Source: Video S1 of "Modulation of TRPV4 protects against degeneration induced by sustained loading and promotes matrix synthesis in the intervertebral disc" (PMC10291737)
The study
The authors keep mouse lumbar functional spine units (intervertebral disc with its adjoining vertebral parts) alive in organ culture, and use drugs, osmolarity and compression to study the role of the ion channel TRPV4 in the disc. Discs are from 16-week-old mice carrying an NF-κB-luciferase reporter, which is not what is imaged here.

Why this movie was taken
To test for functional TRPV4 in the intact disc. The tissue was loaded for 1 h with two calcium indicators: Fluo-4 (green, brighter when intracellular calcium is high) and Fura Red (red, stronger when calcium is low). Live confocal imaging, about 150 µm deep into the annulus fibrosus, single two-colour view. In the protocol, DMSO vehicle was added first and followed for about 200 s, then the TRPV4 agonist GSK101 was added. Doses of 1 µM, 100 µM and 1 mM were used in the study; the dose in this movie is not stated (possibly 100 µM, as in the related still images). Whether the vehicle period is included, the frame interval and the scale are not given; no clock or scale bar is visible in the first and last frames.

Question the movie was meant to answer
Does intracellular calcium in the disc cells change when the TRPV4 agonist is applied, and if so, when and where?

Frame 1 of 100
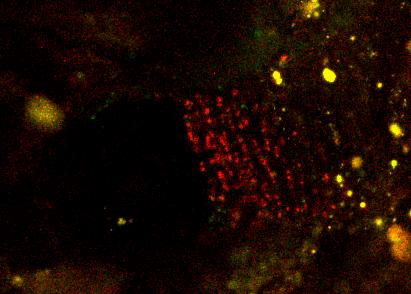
The annulus fibrosus cells at the centre of this living disc are at rest, with low cytosolic calcium: dozens of small cell bodies show strong Fura Red and almost no Fluo-4. They lie in slanting rows, as expected for fibroblast-like cells lodged between the collagen fibres of the lamellae, the layers that resist tension when the disc is compressed and its core bulges.

Such cells normally hold free calcium near 100 nM against millimolar levels outside, using pumps and exchangers, so opening even a few calcium-permeable channels can raise it quickly. TRPV4 is one such channel; in cartilage and other tissues it responds to osmotic swelling and mechanical strain, linking load to cell signalling. GSK101 opens it without any load, so a functional channel should make Fluo-4 rise and Fura Red fall in the same cells.

Not everything bright is resting annulus. The larger bodies and scattered spots around the rows are strong in both channels, so they are probably dye-laden or damaged cells, or autofluorescent material, and are poor calcium readouts. The dark area beside the rows has almost no signal; whether it lacks cells, took up no dye or lies out of focus is unclear. One frame cannot show whether vehicle is already present.

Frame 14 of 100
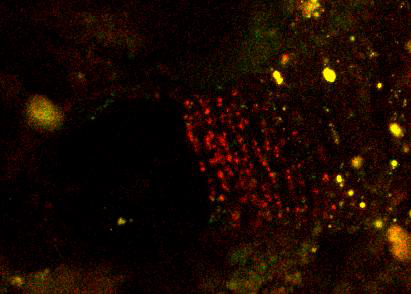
The annulus cells are holding calcium low and steady: through frame 14 the same cells in the same slanting rows keep strong Fura Red with almost no Fluo-4, and none switches, even briefly. The small brightness differences between cells are no larger than frame-to-frame noise. Pumping and leak are therefore probably balanced, with too few calcium channels open to shift either dye.

This matters as a baseline. The cells stay in place and keep their Fura Red, so dye loss, bleaching or drift is not yet mimicking a response, and repeated laser scanning is not itself triggering calcium entry. Spontaneous transients, reported in other connective-tissue cells, are not seen here, though brief ones could fall between frames. The quiet fits the vehicle period, but it would look the same if agonist had been added and not yet diffused through the dense collagen to these cells.

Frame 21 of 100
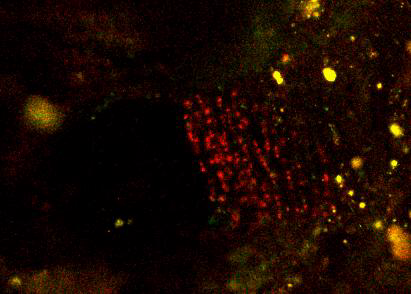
The annulus cells are still at calcium rest: through frame 21 the rows keep strong Fura Red, and no group of cells gains Fluo-4 while losing Fura Red. Calcium entry therefore remains too small, or still matched by pumping, to move either dye.

What changes is the tissue around the rows, not calcium in them. Between frames 20 and 21 a few small spots outside the rows vanish and others appear, including some at the outer edge of the rows. The bodies in and across the dark area slip slightly, while the rows themselves stay in place. The new spots carry both dyes at once, without the opposite swing a calcium rise should give, so an uneven nudge or slight change of focal plane explains them better than cells responding. Adding fluid to the bath could cause such a nudge, but that is a guess; the movie does not show whether vehicle or agonist went in. If agonist did, these cells have not yet responded.

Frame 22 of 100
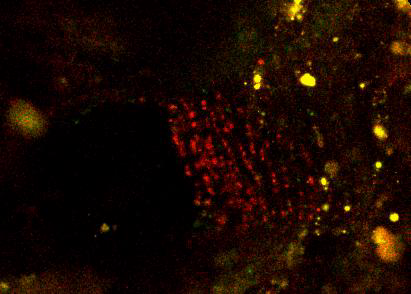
The annulus cells keep their calcium low while the whole disc is displaced. The rows, the dark area beside them and the bodies on both sides all move the same way between frames 21 and 22, and the rows largely keep their spacing and slant. The match is not perfect: bodies beyond the upper row ends travel about 40% farther than the rows. The specimen therefore mainly shifted or tilted in its dish, perhaps bending slightly, rather than having its lamellae strongly stretched or compressed. Several dye-laden bodies outside the rows fade, appear or change outline, so the focal depth probably changed too, and these are not calcium events.

Within the rows, Fura Red stays strong and Fluo-4 does not rise. This larger jump strengthens the earlier suspicion of a disturbance such as fluid addition, but cannot say whether vehicle or agonist went in. TRPV4 can respond to strain in other tissues, yet this nudge evokes no visible calcium entry; it may strain the cells very little. Any agonist just added would still need to diffuse into the dense matrix.

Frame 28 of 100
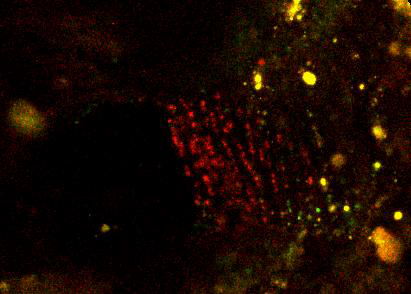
The first annulus cells now let calcium in, starting at one corner of the cell field: the lower end of the rows, on the side away from the dark area. A cell there turns from Fura Red to Fluo-4 by frame 25, brightens at 26, and several neighbours follow by 28, as the switch reaches inward along the row ends. Fura Red fades there while Fluo-4 rises, the opposite swing that movement or refocusing would not readily give. The central rows still hold calcium low.

This local start and cell-by-cell spread fit GSK101 seeping in from an exposed surface and opening TRPV4 as it reaches each cell, perhaps with store release adding to the rise. A signal passed between cells is also possible. The onset soon after the specimen shifted makes agonist addition the likelier cause of that nudge, though a delayed response to the disturbance itself cannot be excluded. Without a blocker here, TRPV4 remains an inference.

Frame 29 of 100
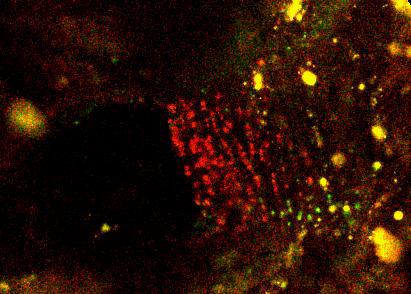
The calcium rise is still confined to the lower corner of the annulus, where it is probably recruiting a few more cells. Between frames 28 and 29 Fluo-4 strengthens in the cells already switched and shows in a few more beside them, up to the lower ends of the nearest rows. The central rows keep strong Fura Red with no matching Fluo-4, so calcium entry there still does not outpace pumping.

The whole field also brightens in this one step, in both channels and even in the dye-laden bodies, so part of the Fluo-4 gain is probably an imaging change. The stronger Fura Red in the rows is therefore not a further fall in calcium. What supports a real response is Fluo-4 dominance over Fura Red in the corner cells alone.

An edge that advances while cells deeper in the rows stay quiet still fits agonist diffusing inward, though signalling between cells remains possible.

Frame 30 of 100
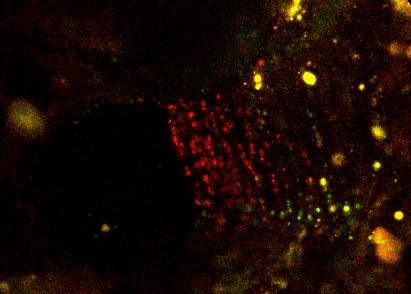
The corner cells keep their calcium raised, and the response is now entering the lower ends of the nearest rows. Fluo-4 still dominates in the cells that switched earlier. Since frame 28 about a dozen row-end cells beside them have moved from Fura Red toward Fluo-4, while cells deeper in the rows keep Fura Red as their only clear signal. The whole field dims in this step, dye-laden bodies included, so the brightening at frame 29 was a passing imaging change, and the overall weaker Fura Red in the rows is not calcium entry. The changed balance between the dyes at the row ends is what marks real recruitment, and it lies only beside cells that had already switched.

The earliest responders have not returned to rest over several frames. This suggests calcium entry that still outpaces pumping, as expected if agonist is opening TRPV4, rather than a single brief store release. Without a frame interval, though, how long this lasts is unknown.

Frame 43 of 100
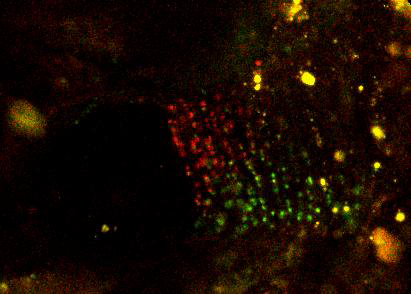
The calcium rise is now sweeping through the annulus as a front, carrying on from the row ends recruited by frame 30. Cells at the lower ends of the outer rows switch by frame 34, the lower middle rows follow by 37, and the front then moves up the rows and toward the dark area, so that about half the cells have switched by 43. Each cell gains Fluo-4 and loses Fura Red in place, while the dye-laden bodies nearly all keep their dye balance, so neither movement nor brightness drift explains it. Two round bodies beside the outer rows do drift, so they are probably loose rather than held in the matrix like the annulus cells. Cells with both signals mark the front at frame 43; beyond it, the upper rows and those bordering the dark area mostly stay at rest.

This order fits GSK101 diffusing through dense matrix and opening TRPV4 locally, although a cell-to-cell relay could look similar. The late response beside the dark area suggests that it is not an easy route for agonist. The first responders still hold calcium high. In cells made to express TRPV4, GSK101 also gave a plateau lasting over 30 minutes although the channels partly desensitised (PMC3038856), so the plateau alone does not show that the channels remain fully open.

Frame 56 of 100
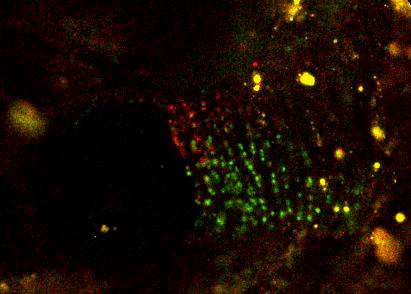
The annulus cells now hold raised calcium across most of the field, as the front climbs the rows and reaches the edge of the dark area; roughly four in five have switched. The middle rows change from Fura Red to Fluo-4 by about frame 49, and the lower cells bordering the dark area follow through 52-56. Only the upper corner beside that area clearly keeps Fura Red. There, a few cells gain Fluo-4 by frame 56 while close neighbours stay at rest, so cells probably differ in TRPV4 number, sensitivity or agonist exposure.

The front is slowing as it goes deeper, and each cell now takes longer to switch: the middle half of the dye change took about four frames in the corner responders but about ten in cells recruited during the 40s. A diffusing agonist should do this, because its concentration climbs more slowly farther from the source; a relay that renews itself at each cell would keep a steadier pace. If the roughly 200 s vehicle period ended at the nudge near frame 21, each frame lasts about 10 s and the spread has taken some five minutes, but that is a guess.

The corner responders still have not recovered.

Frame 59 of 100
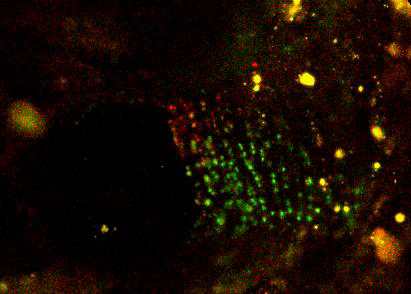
The last resting annulus cells are being recruited slowly: over these three frames the front only nibbles at the boundary of the upper corner beside the dark area. A few cells there that still carried Fura Red at frame 56 look mixed or Fluo-4 dominated by 59. The string of cells along the dark edge is starting to respond too: it loses some Fura Red and gains about half as much Fluo-4 again, mostly in one cell midway along it, though Fura Red still dominates. Most of the corner beyond it still keeps calcium low.

Elsewhere the cells hold their raised calcium, with no visible recovery or oscillation, so entry and removal have probably settled at a new, higher balance. The dye-laden bodies farther out keep their dye balance and give no sign of a response.

Resting cells sitting right beside responders for several frames argue against a fast relay, and fit agonist arriving late at the corner or cells there being less sensitive.

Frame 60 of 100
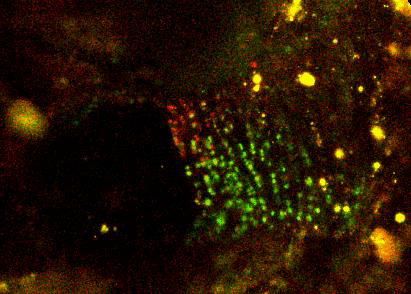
The annulus cells show no clear new calcium response in this single step: the raised level holds through the middle and lower rows, and the upper corner beside the dark area keeps its mix of resting and responding cells. Fluo-4 and Fura Red both brighten across the whole field, including the background haze and the dye-laden bodies, so this is probably an imaging change like the one at frame 29, not more calcium entry.

The balance between the dyes is the safer readout, and it barely moves. Cells along the upper dark edge still favour Fura Red but keep the small shift toward Fluo-4 gained by frame 59, so their recruitment has begun and is slow.

Even in this brighter frame the dark area shows no rows of cells in either dye, only the same few two-dye specks. Its silence therefore says nothing about whether cells there have TRPV4.

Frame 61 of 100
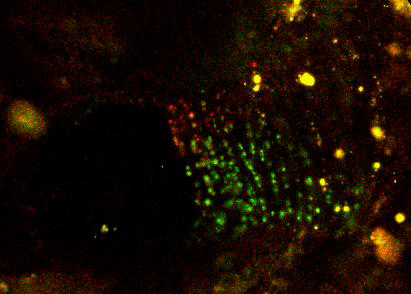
The annulus cells' calcium state does not visibly change in this step: the middle and lower rows keep Fluo-4 well above Fura Red, and the cells along the upper dark edge still favour Fura Red. Both dyes dim together across the field, in the haze and the weaker dye-laden material as well as in the rows, so the brightening at frame 60 was indeed a passing imaging change. The lower Fluo-4 is therefore not the start of recovery; cells pumping calcium back out should regain Fura Red as Fluo-4 falls, and the responders do not.

The upper corner thus remains divided, with low-calcium cells sitting close to responders. That persistence still fits agonist arriving late there or cells with less responsive TRPV4, and one more frame cannot separate the two.

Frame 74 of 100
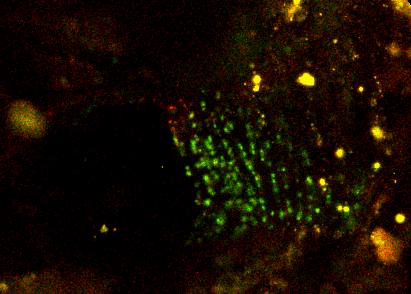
The holdout annulus cells in the upper corner are now taking up calcium, so most of them were late rather than unable to respond. Cells at the upper row ends shift from Fura Red toward Fluo-4 through about frame 67. The string along the dark edge follows, its lower cells turning mixed and then narrowly Fluo-4 dominated by 74. Only a few cells at the very tip still clearly keep Fura Red.

The front thus keeps its direction but continues to slow: over this last third of its path it moves at roughly a third of its starting speed, as expected if agonist is still seeping in from the far corner. Less sensitive cells could also be crossing threshold as the dose builds, but a fixed lack of TRPV4 now looks unlikely for most of this corner. A lone cell above the rows, which drifts slowly and so is probably not held between lamellae, also loses Fura Red while its Fluo-4 more than doubles. It looks mixed by 74, and the dye-laden bodies beside it hold steady, so it is probably responding too.

The earliest responders as a group still show no recovery, so removal has not overtaken calcium supply.

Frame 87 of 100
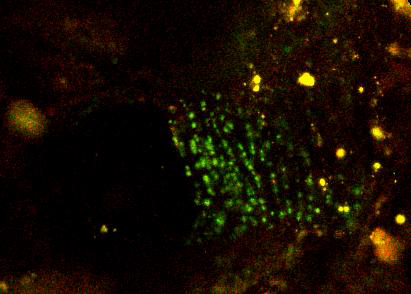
The last annulus cells holding out beside the dark area are now letting calcium in, so nearly every cell visible in the rows has responded. At the very tip of the upper corner, the few cells that still kept Fura Red turn mixed by about frame 81. By 87 one has about as much Fluo-4 as Fura Red and its neighbour is still mixed. The front has thus crossed the whole cell field, which makes functional TRPV4 in most of these cells likelier than in a sensitive subset, though without a blocker that remains an inference. The lone cell above the rows has also switched: Fluo-4 now slightly exceeds Fura Red and has stayed up for about ten frames.

Among the earlier responders, most keep their dye balance, and a slight loss of both dyes in the outermost ones fits bleaching or dye loss. One cell in an outer row is different. From about frame 76 its Fluo-4 falls by half while Fura Red rises in the same place, and its neighbours in the row do not change. That is probably a partial recovery in a single cell. In other cells GSK101 causes partial TRPV4 desensitisation (PMC3038856), but stronger pumping in this cell would look the same.

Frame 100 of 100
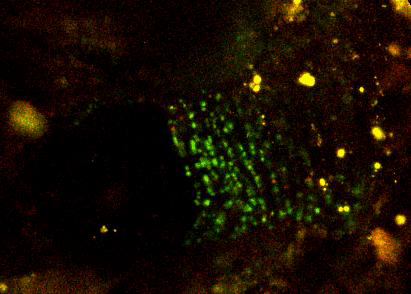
The annulus cells end the movie with calcium still raised across nearly the whole cell field, and the last holdouts are finishing their switch. At the tip beside the dark area, the cell that was still mainly Fura Red at frame 87 now carries both dyes about equally, while a neighbour just below stays mixed. Elsewhere the rows hold Fluo-4 dominance with no coordinated recovery or oscillation.

A few isolated outer-row cells, all early responders, do turn back toward rest. The one that began before frame 87 goes on losing Fluo-4 and regaining Fura Red. From about frame 91 a second cell in the next row nearly returns to its resting dye balance, and a third, farther out, loses Fluo-4 steadily and ends with Fura Red ahead. Dye leaking from a dying cell should not bring Fura Red back, so partial calcium recovery is likelier, though a slight change of focus near frame 89 could contribute.

The long plateau in the rest fits agonist remaining in the matrix. In TRPV4-expressing cells given GSK101, calcium also stays high although the channels partly desensitise, probably helped by store release or weaker extrusion (PMC3038856). Fluo-4 saturates at high calcium, though, so a flat signal could hide further rises or slow declines, and calcium overload is possible. Attributing the response to TRPV4 still needs a blocker or knockout.

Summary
Annulus fibrosus cells normally hold cytosolic calcium low by pumping it out. TRPV4 is a calcium-permeable channel that GSK101 can open without mechanical load. From frames 1-21 the cells, in slanting rows probably set by the collagen lamellae, stay at rest: Fura Red is strong and Fluo-4 almost absent. The specimen shifts at frames 21-22, perhaps as drug is added, with no immediate response. By frame 25 a first cell switches to Fluo-4 at the outer row ends, away from the dark area, and neighbours follow by 28. A calcium front then crosses the rows, reaching about half the cells by 43 and four in five by 56, and slowing as it goes. The corner beside the dark area responds last, mainly between 59 and 100. Most cells hold calcium high to the end, so calcium supply and removal have probably reached a raised balance; a few outer cells partly recover. Gradual agonist penetration is the likeliest explanation for the order. No clock is shown, so times are in frames.

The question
Yes: calcium rises in nearly all visible annulus cells. The movie shows when and where clearly, but its link to the agonist only partly. Frames 1-21 give a quiet baseline, 25-28 the onset at one outer corner, 43 and 61 the advance, and 100 the nearly complete response. Fluo-4 rises as Fura Red falls in the same cells while nearly all dye-laden bodies keep their dye balance, which argues against movement or bleaching. Agonist addition is not marked, so the delay after GSK101 is unknown. This fits functional TRPV4, but without a blocker, knockout or separate vehicle control it does not prove it.

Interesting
1. The response crosses the tissue as a slow, directional front that decelerates to about a third of its starting speed. Cells reached later also switch more slowly: the middle half of the dye change takes about 4 frames in the first responders and about 13 in the last. Agonist diffusing through dense matrix should do both; a self-renewing cell-to-cell relay should not, but graded TRPV4 sensitivity could contribute. I am confident in the front and its slowing, fairly confident in diffusion. Test with a diffusible tracer, several doses and a gap-junction or ATP-signalling blocker.

2. Neighbours at the front mostly switch within a few frames of each other, yet around frames 56-61 some resting cells sit beside responders. Channel number, threshold or local access may differ. I am fairly confident in the mosaic, not its cause. Test by staining TRPV4 in the same cells after imaging, or by uncaging calcium to check that the dyes respond equally.

3. Calcium stays high without coordinated oscillation, yet three isolated outer-row cells lose Fluo-4 and regain Fura Red late, starting near frame 76 in the first and near 91 in the second, while their neighbours hold. This could be desensitisation, stronger extrusion, or slight focus change; I am fairly confident in the reversal, not its cause. GSK101 plateaus elsewhere outlast partial TRPV4 desensitisation (PMC3038856), so a plateau does not prove open channels. Test with longer recording, agonist washout, a TRPV4 antagonist and a viability dye to check for overload.

